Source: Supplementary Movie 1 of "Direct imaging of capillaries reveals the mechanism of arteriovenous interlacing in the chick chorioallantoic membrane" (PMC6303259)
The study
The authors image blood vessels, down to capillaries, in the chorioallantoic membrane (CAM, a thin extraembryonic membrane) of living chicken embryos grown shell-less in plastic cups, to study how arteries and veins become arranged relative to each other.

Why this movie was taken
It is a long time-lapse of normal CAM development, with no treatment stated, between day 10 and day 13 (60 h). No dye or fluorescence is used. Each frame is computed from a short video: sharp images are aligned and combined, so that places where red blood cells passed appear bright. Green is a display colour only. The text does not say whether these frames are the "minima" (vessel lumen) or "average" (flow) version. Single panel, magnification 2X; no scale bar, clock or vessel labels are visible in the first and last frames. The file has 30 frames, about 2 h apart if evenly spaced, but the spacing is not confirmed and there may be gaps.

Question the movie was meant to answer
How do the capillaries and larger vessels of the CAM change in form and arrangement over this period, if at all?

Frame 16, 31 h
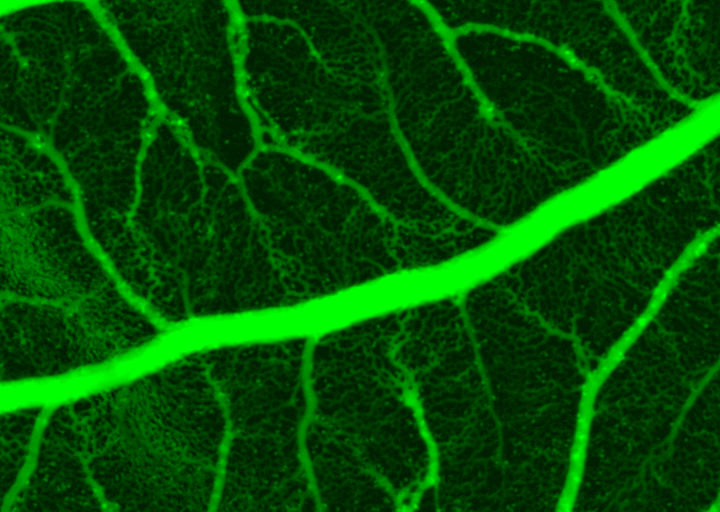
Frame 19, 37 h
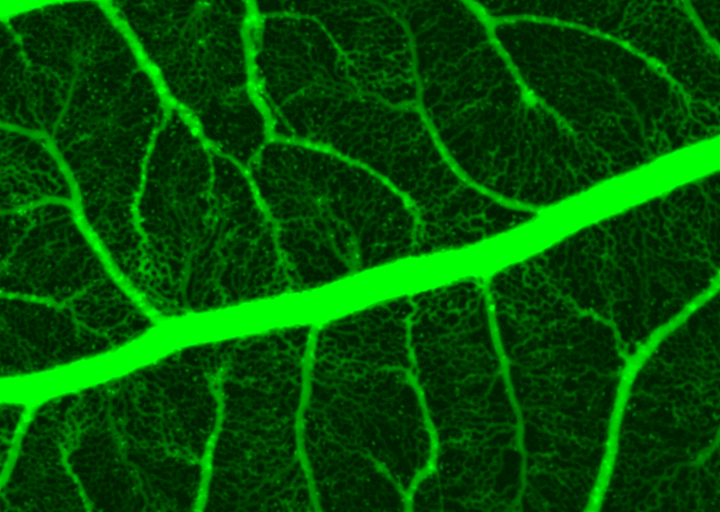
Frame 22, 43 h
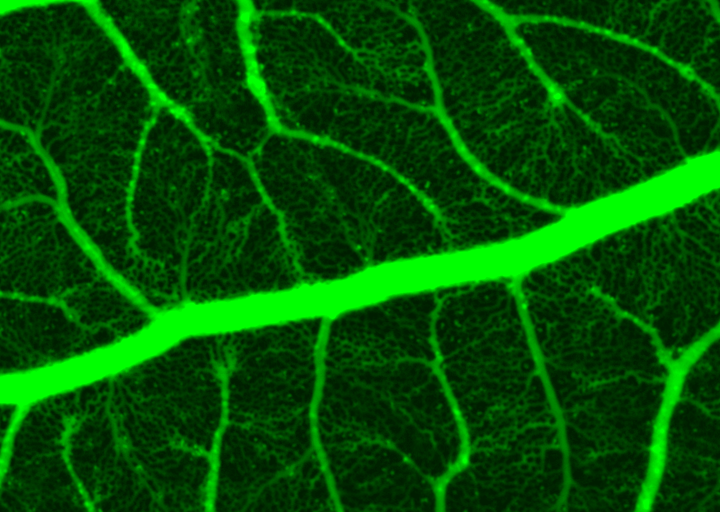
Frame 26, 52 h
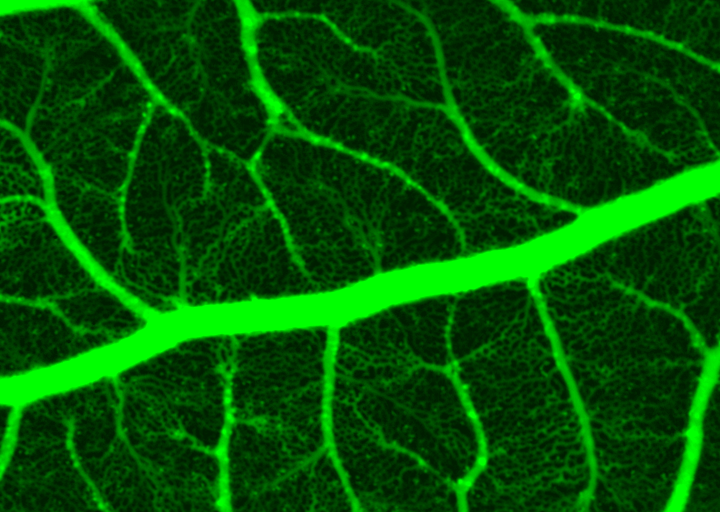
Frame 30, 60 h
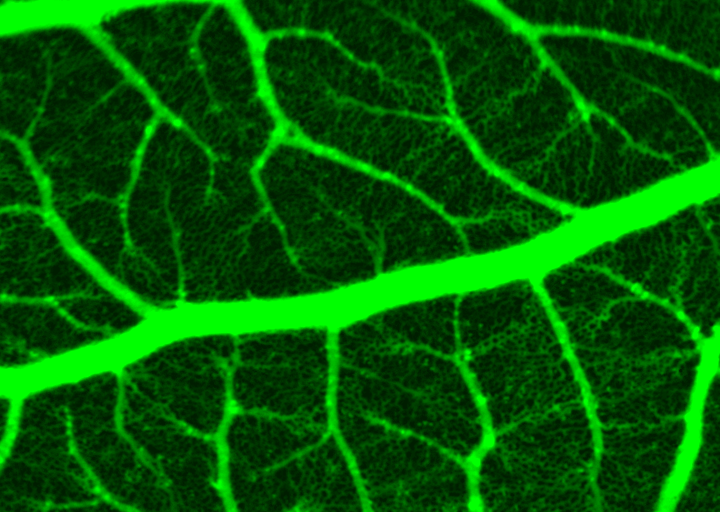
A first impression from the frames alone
A branch gains a second parent, drifts toward it, then returns to its first parent and drops the second. Seen: the limb starts on the central upper tree and gains a link to the neighbouring tree by about 29-31 h. The links are near equal at 37 h. The central link is the fainter one at 43 h and the brighter one by 50-52 h. The neighbour's link is gone at 54 h and does not return. Established: shear can stabilise used vessels and low flow favours pruning. Inference: two same-type feeders on one branch behave like a slow competition (tens of hours) that ends in a fast disconnection (about 2 h or less), suggesting a flow threshold and a reserve route. The reversal shows that the link fading at mid-movie was not committed to regress. Flow was not measured.

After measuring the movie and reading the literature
A small artery branch gains, then loses, a second feeder
In a growing chick egg-membrane, one small artery branch was joined for about 20 hours to two neighbouring artery trees, and then the newer link stopped showing blood passage while the older, narrowed link widened again; whether blood flow decided this was not tested.

An arteriole should have one parent. Here one limb above the middle vessel was for a time joined to two. This is one event in one embryo, and flow, depth and vessel-wall identity were not measured. The trees carry the dots and goose-foot tips of the paper's labelled arteries, so arterial identity is inferred from form.

At 19-21 h the limb hangs from the central tree. Capillary arcs from the neighbour reach it by 21-23 h and have become a clear Y by 31 h. The neighbour's link then gains: its width times contrast relative to the central link rises from 0.29 at frame 15 to 1.01-1.07 at frames 22-24. The links became about equal; they did not invert. Between frames 26 and 27 the neighbour's link goes: its weakest point drops from 63 to 9 grey levels, within the range of random capillary paths. The limb's angles change in the same step, which brightness or focus would not cause. A stub remains.

The central link narrowed from 8.8 to 5.5 pixels and returned to 8.0. The first reader took this as a link nearly lost and then rescued. A control weakens that: the central tree's right branch, outside the loop, narrowed from 13.0 to 9.0 and returned to 11.2, and the trunk also dipped. Relative to that branch the link changed little, lowest at frame 24. Much of the dip may be the whole tree rounding off, which the paper says makes vessels look narrower.

Supply changes precede the loss: the neighbour's stem narrowed from about 12 to 7.5 pixels and the central trunk broadened by frame 26. But the neighbour's trunk did not fall lastingly, and its link was still strong at frame 26. Ordinary flow-dependent pruning of a temporary loop fits best; mechanical breakage remains open.

A lower limb in the same movie also exchanged feeders, and there the newcomer won. So the return is 1 of 2 exchanges, and 0 of 4 other movies sampled showed it. The source text and figures viewed do not report it; Figs 3 and 5-7 were known only by legend. In the zebrafish eye, a Y likewise resolves to one feeder, losing the original arm. What is left as new is one example with the opposite outcome. A flow threshold or reserve route is not supported. The authors' 5-minute data and raw red-cell videos could test whether flow in the neighbour's link slowed or reversed first.

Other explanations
1. Delamination/depth (the paper: flat vessels look wider, and narrow as they round off). Raised: about 50% as a main cause of the width dip, since the whole central tree narrows together; 10% as the cause of the loss. Against the latter: missing midpoint and changed angles.

2. Tissue stretch or swelling squeezed or broke the link, flow secondary: about 20%. For: the paper describes swelling and late contraction, and the link failed abruptly without prior fading. Not tested by any strain map.

3. Intact tube without red cells, thus invisible: about 10%. The bend change argues against but does not exclude it. 'Loss' here strictly means loss of red-cell signal.

4. Optical crossing without a junction: about 5%. At frames 12-15 the strand runs beside the limb with a dark gap. Against: the limb realigns and later bends back. No depth imaging.

5. Focus or processing artefact: about 3%. Against: absent over four frames, neighbours sharp, same-frame ratios.

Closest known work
Nearest opened: PMC3795766 (passages). Zebrafish eye: a sprout joins a perfused vessel, forms a Y, one arm detaches, with flow differences helping completion. Same: Y then single feeder. Differs: there the original arm is lost; here, in 1 of 2 exchanges, the newer arm is lost.

PMC3419171 (passages): zebrafish midbrain loops; an irreversible velocity drop preceded narrowing by 142±27 min in 12 of 12 pruned segments. Differs: flow was measured. It does not conflict with ours, as we measured no flow.

Abstract only: PMC7909651 (bifurcation preservation model), PMC4401640 (regression by endothelial migration), PMC2911408 (flow and pillars in CAM), PMC13561423 (diameter, shear, pressure in pruning).

Left as new: a single example, between arterioles of the CAM, where the older feeder narrows and widens again and the newer one goes. Seven searches of PMC titles and abstracts found no such case; they do not cover the wider literature.

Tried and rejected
Full inversion of the links: only near-equality. Gain at 29-31 h: precursors at 21-23 h. Repeated frames, gain or focus as the cause: rejected. Link-specific regress-and-rescue: weakened by the right-branch and trunk control. Limb growth under dual feeding: not supported, width unchanged and contrast partly gain. Threshold: untestable at this spacing. Same sequence in Movies 4, 5, 8, 9: none seen. First script gave no output and was rewritten as a check. Lower pair: roots leave the frame, so its two stems may share a parent.

